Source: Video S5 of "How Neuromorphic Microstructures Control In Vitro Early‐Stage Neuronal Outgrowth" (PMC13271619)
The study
The authors print arrays of microstructures modelled on dendritic spines (thin, stubby or mushroom-shaped) by two-photon polymerization at three densities, coat them with poly-L-lysine, culture primary cortical neurons from 9-day chicken embryos on them, and examine early growth.

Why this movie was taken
It is one of nine live recordings, one per shape and density; this one is listed as stubby microstructures at medium density (0.11 spines/µm²). Brightfield, no fluorescent marker, grey-scale, single field at 37°C, during the first 24 h after seeding. The regular grids of dark dots are the printed microstructures, in several separate patches; the analysis distinguishes pillar regions from control regions, and some fields contain more than one pillar geometry. No drug or genetic treatment. No clock or scale bar is visible in the frames shown; the frame interval is not stated (73 frames).

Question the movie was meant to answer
How do neurons and their neurites behave over the first day on and around the microstructures, and does this differ from the areas without them?

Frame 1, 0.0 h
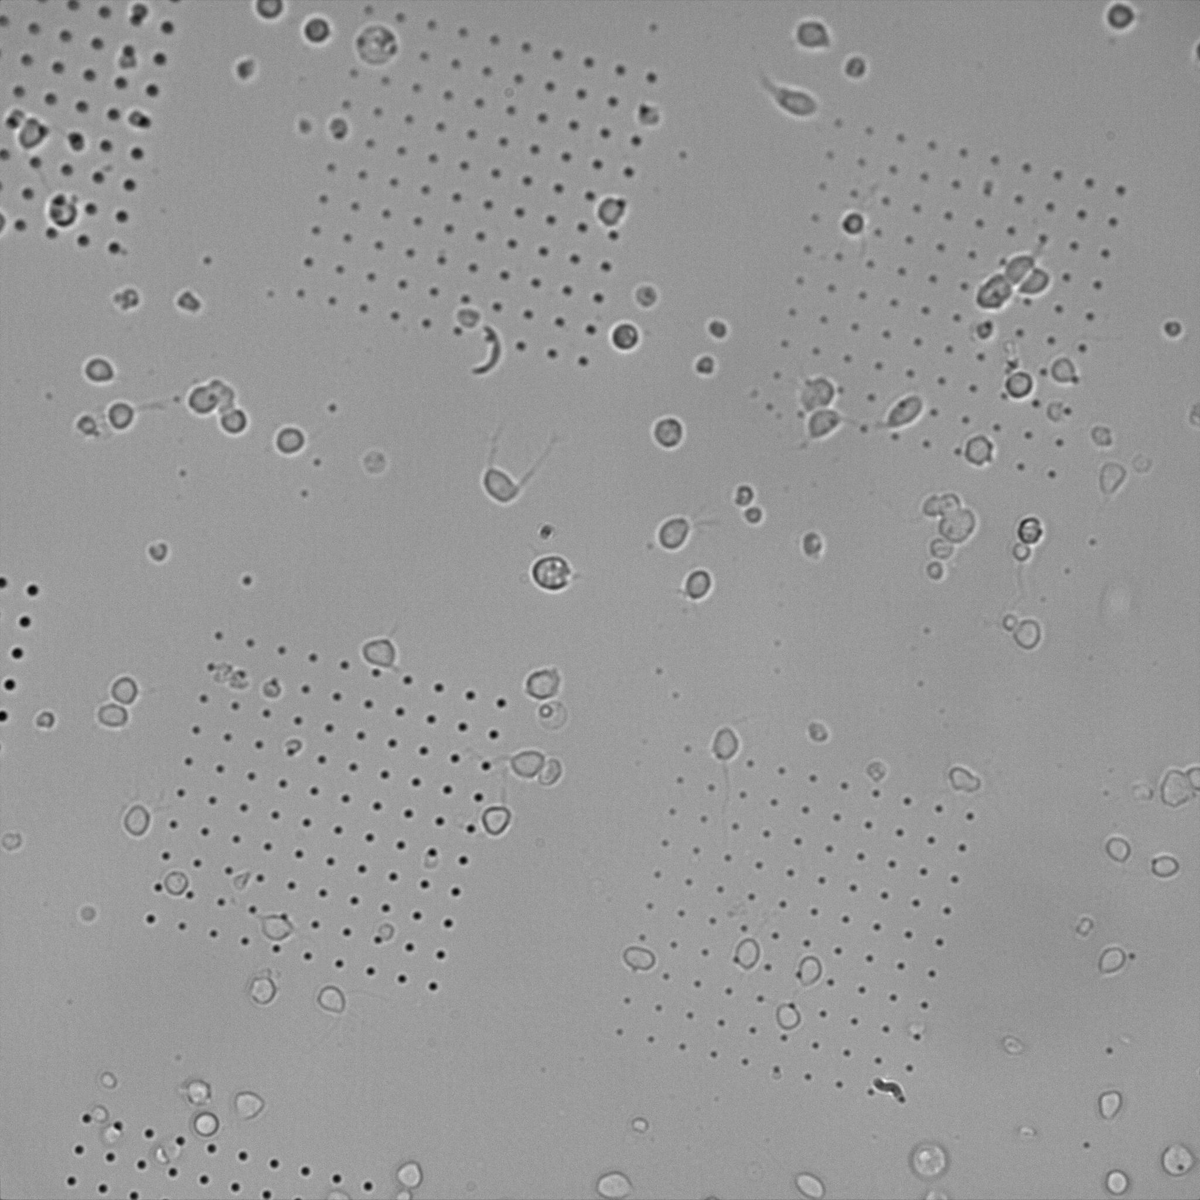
These are cortical neurons from a 9-day chick embryo, dissociated so that they have lost most of their processes and must rebuild them. In culture, such cells normally first stick to the positively charged poly-L-lysine, then put out exploratory filopodia and lamellipodia. Actin-driven growth cones then pull out thin neurites, which microtubules invade and stabilise. The printed pillars add coated vertical surfaces that somata could lodge against and growth cones could grip, follow or avoid. The movie tests whether that changes attachment, movement or outgrowth compared with the flat areas between patches.

Most cells are still compact, round or oval somata, single or in small clumps, and no network joins them, but rebuilding is already under way. On flat substrate a neuron between the patches extends two slender processes, and one at the edge of the lower right-hand array sends a long, faint neurite in among the pillars. Short links already exist too: a thick process joins two somata at the lower edge of the upper right array, and thinner ones join a pair inside the upper left array and a pair at the right edge of the lower left array. One frame cannot tell pillar capture from chance landing, and neurons occupy both surfaces. A few granular or shrunken cells are probably damaged by dissociation; without a marker, neither viability nor cell type is certain.

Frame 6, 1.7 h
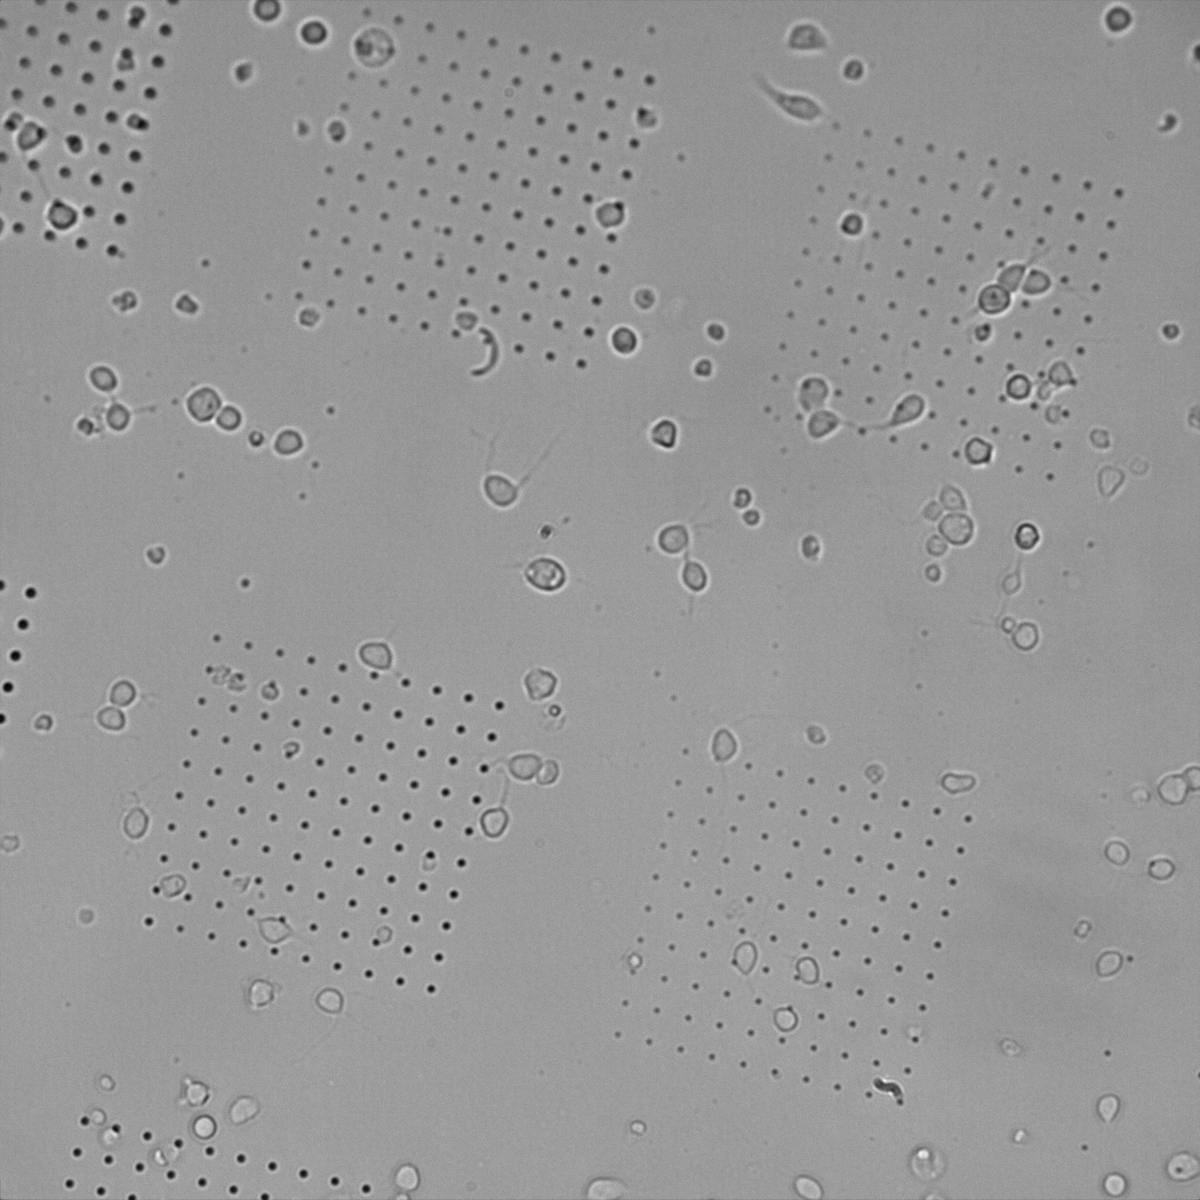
The neurons are moving from attachment into exploratory outgrowth, but unevenly. The cell above the lower right-hand array keeps its long neurite among the pillars and lengthens a second, faint one in an arc over flat substrate toward a small neighbouring body. Such growth probably reflects actin-driven growth-cone advance, followed by microtubule entry. The two-process neuron between the patches shows little net extension, and the vacuolated oval cell below it puts out a process by about 0.7–1.0 h and has lost it again by 1.7 h, so early sprouts are provisional.

Elsewhere on flat substrate, two separate neurons draw together by about 1 h, after a short process has appeared between them, and stay in contact. Traction along that process could do this, as could soma migration. Farther right, a small body shifts along a neurite and elongates, either a migrating cell or one being pulled. These contacts cannot be called synapses.

A swollen, translucent cell beside the lower left-hand array collapses to a remnant, consistent with lysis. Most somata touching pillars barely move, but many on flat areas are equally stationary, so pillar anchoring is not demonstrated.

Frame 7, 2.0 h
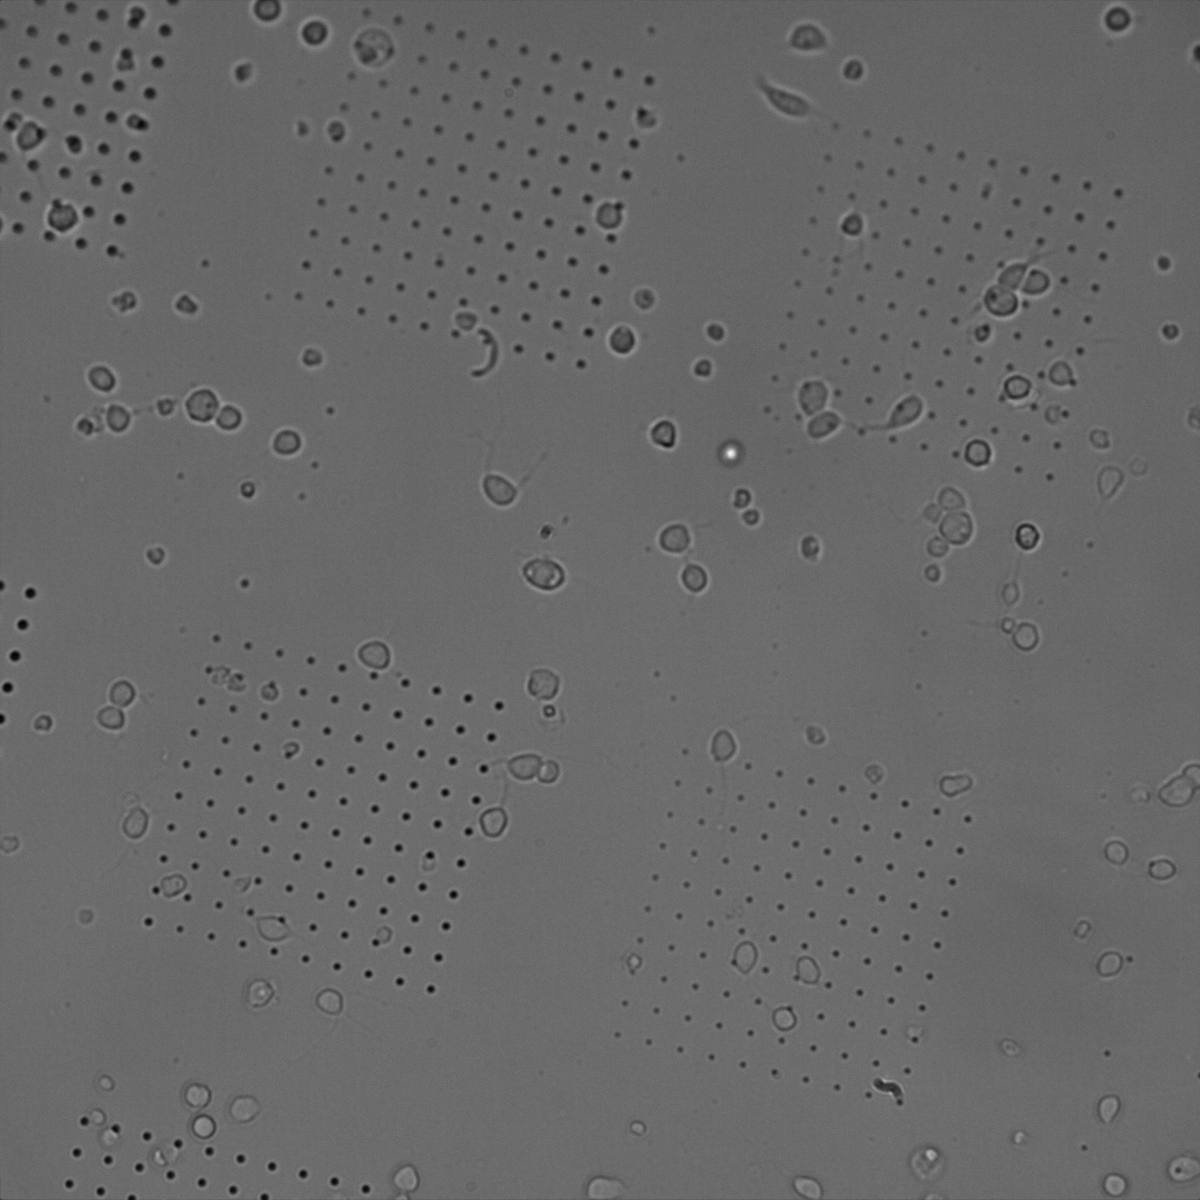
Outgrowth is continuing by trial and error, with some cells extending processes while others withdraw them. The spindle-shaped cell above the upper right-hand array backs away from the array by about a third of a soma diameter, which exposes more of a fine, tapered process still attached at the array's corner pillar. The process was already there as a short thread, so this is soma movement on a tether rather than new growth. On flat substrate below that array, another neuron shows a fine process again. Meanwhile, the two-process neuron between the patches appears to shorten one neurite, and a spiky cell near the lower left array rounds up within a thin rim. Such reversals probably reflect actin retraction before microtubules have stabilised a process; the dimmer frame could hide the finest tips, but not this rounding.

Farther left, a small body now sits at the tip of a neurite facing a neighbouring pair, perhaps captured from the medium, since other bodies are still arriving. The body riding the neurite below the upper right array has moved farther down it. Extension and retraction occur off the pillars too. One tip is held at a pillar, but a single tether is no evidence of a preference.

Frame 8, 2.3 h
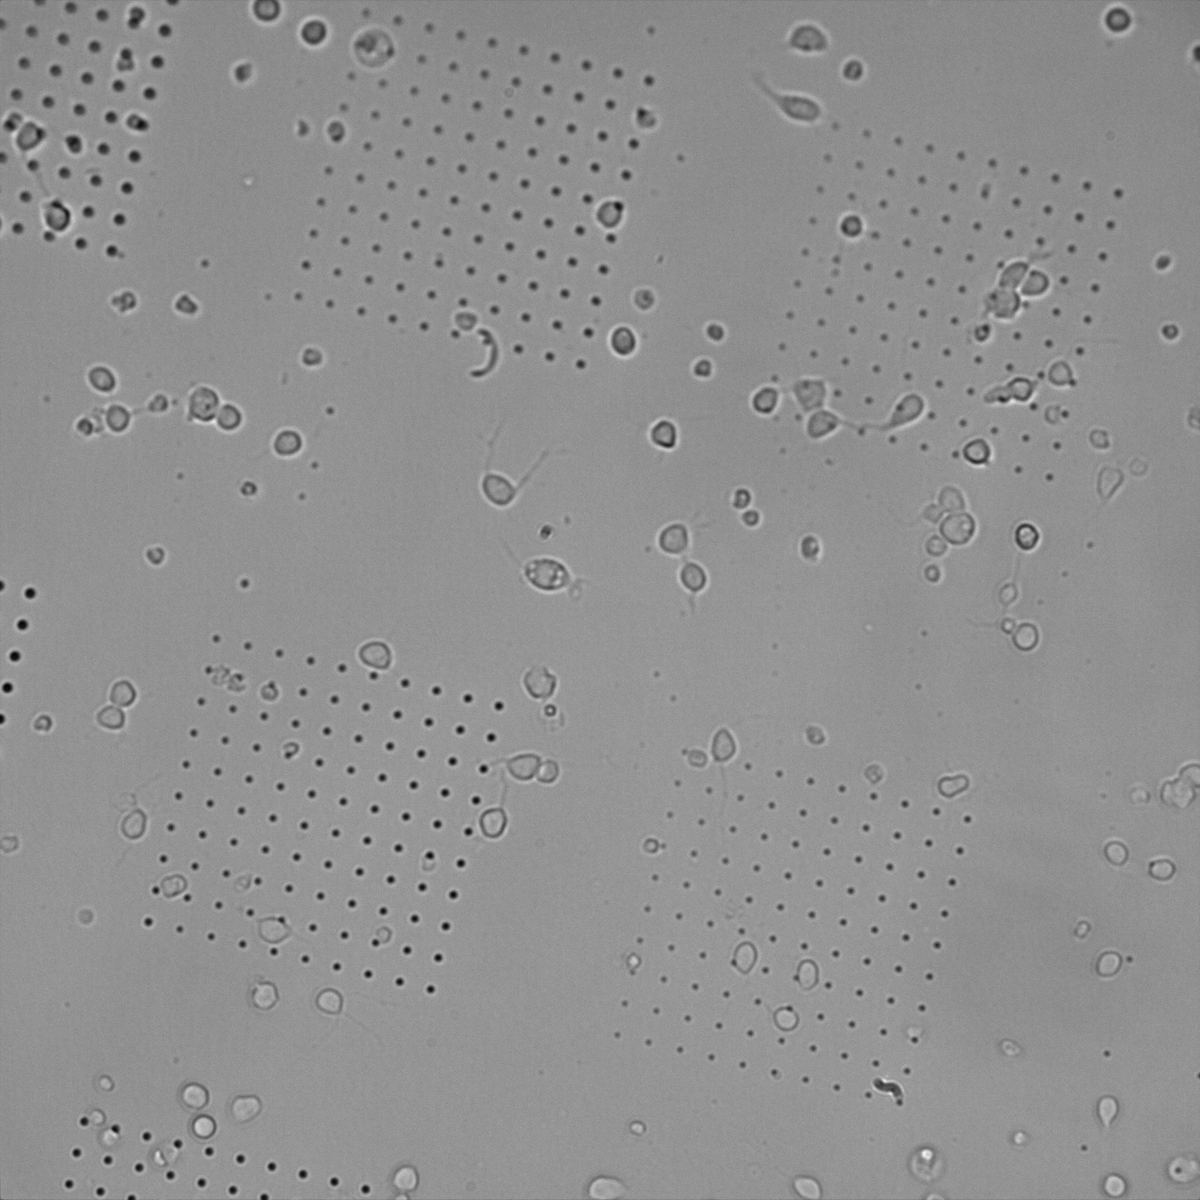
Attachment and outgrowth overlap: cells are still settling while earlier arrivals test and rework their processes. On flat substrate, the two-process neuron's shortened neurite is long again, now with a bent, fine tip, so any withdrawal was a pause. The vacuolated oval cell just below it, which had rounded up, sprouts again, with a thin process at one end and a lobed, growth-cone-like protrusion at the other. Its soma has carried bright vacuoles since recording began, which could reflect membrane turnover or dissociation stress; they have not stopped it from growing.

The spindle-shaped cell moves its soma back toward the upper right array, shortening the exposed thread to the corner pillar and leaving a long tail behind. This reverses its retreat, so the soma is shuttling along its own process while the tip stays put.

New bodies appear beside a pair at that array's lower edge, beside the neuron above the lower right array, and next to a pillar inside it. The first may be the bright, floating body seen earlier nearby. Landings both on and off pillars show no clear preference.

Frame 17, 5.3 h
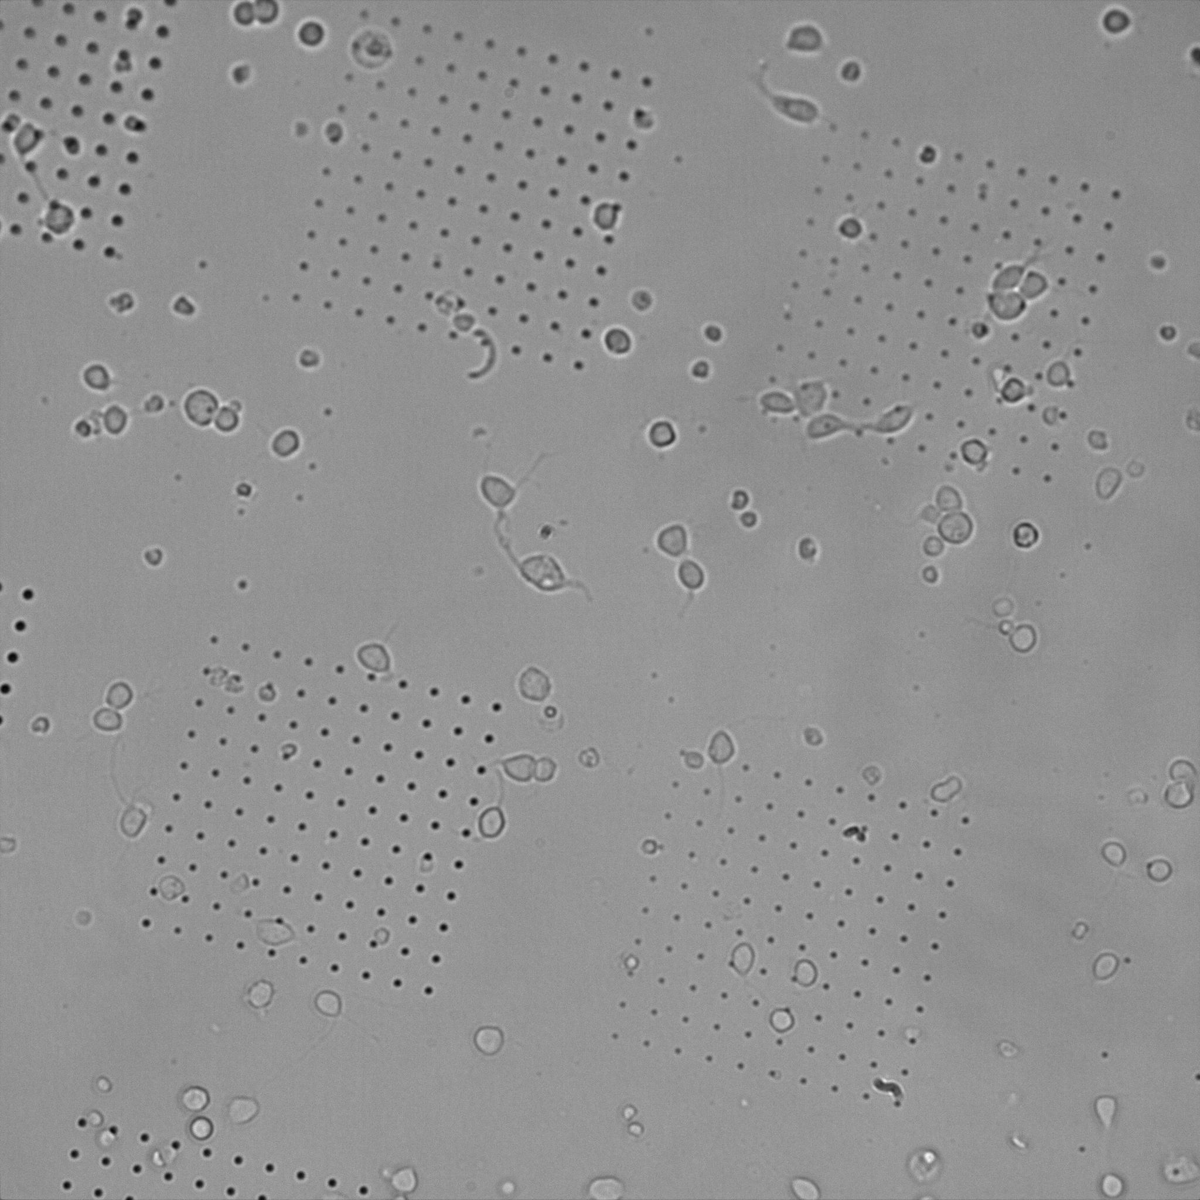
Neurite outgrowth is joining neighbours, and one existing link is starting to shorten. On flat substrate, the vacuolated neuron's thin process reaches the two-process neuron by about 3.7 h. The bridge then carries a bead and by 5.0 h divides into two strands near the upper soma, so its thickening comes at least partly from a second strand; microtubule entry is possible but not shown. Its lobed end extends into a tapered neurite, and its vacuoles reduce to one bright one. The bridge cannot be called a synapse.

Left of the lower left array, a fine thread joins a neuron to a nearby pair, first at 3.3 h and steadily from about 5 h, as the neuron's opposite process fades. A cell below that array shows a long, faint neurite running away from it. The body riding the neurite below the upper right array comes to rest close to the cells at its end as the thread fades.

Pillars take part too. At the lower edge of the upper right array, the right soma of the pair linked since the start slides along its process toward its partner from about 4 h. Inside the arrays a neuron extends a short process, and a small body or protrusion keeps changing position around one soma. New round cells still arrive. Linking proceeds on both surfaces.

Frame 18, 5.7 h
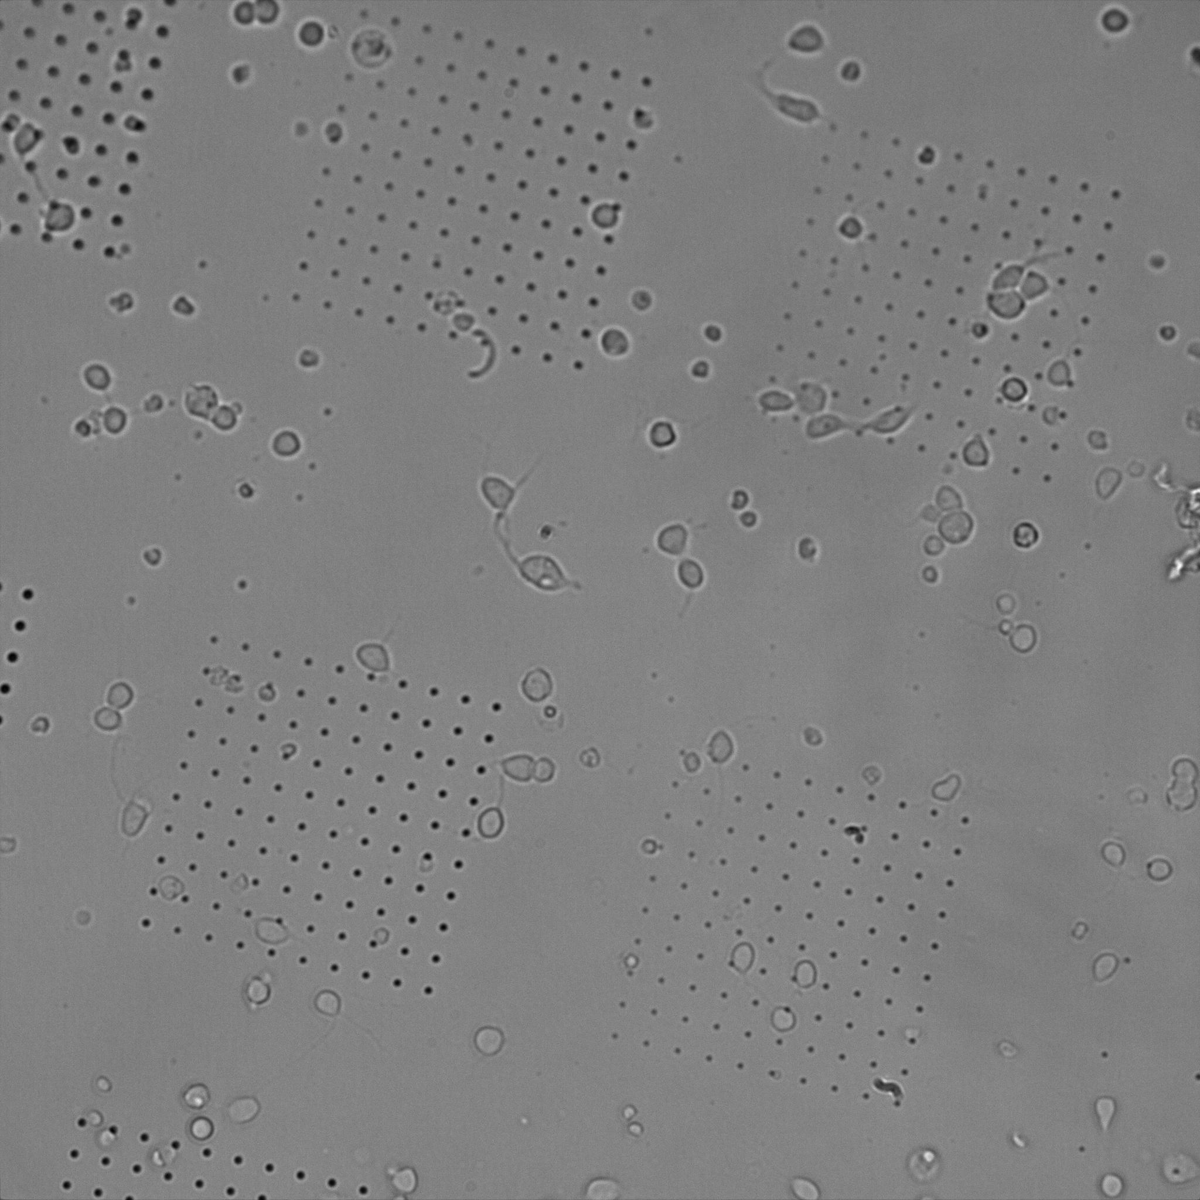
Neurons that had stayed round are now breaking symmetry, while established neurites keep remodelling. On flat substrate below the upper middle array, a compact cell puts out hair-fine processes on both sides, and one of the pair below it adds a short sprout. These are probably actin-based protrusions that may or may not mature into neurites.

Inside the upper right array, the clustered trio's process lengthens and bends between pillars, toward a soma below that has its own fine process facing it; a target neighbour explains the bend as well as the pillars do. At that array's lower edge, a round cell becomes teardrop-shaped, its point facing inward, and the soma sliding along its link stretches into a spindle with a fine trailing process. One point is weak evidence for guidance when sprouting also occurs on flat areas.

The bridge between the two flat-area neurons persists, whereas the lower cell's opposite neurite shortens to a stub; the connection outlasts the free tip here. Farther left, a smooth, round cell becomes lobed and granular, which could mean blebbing and injury or vigorous membrane protrusion.

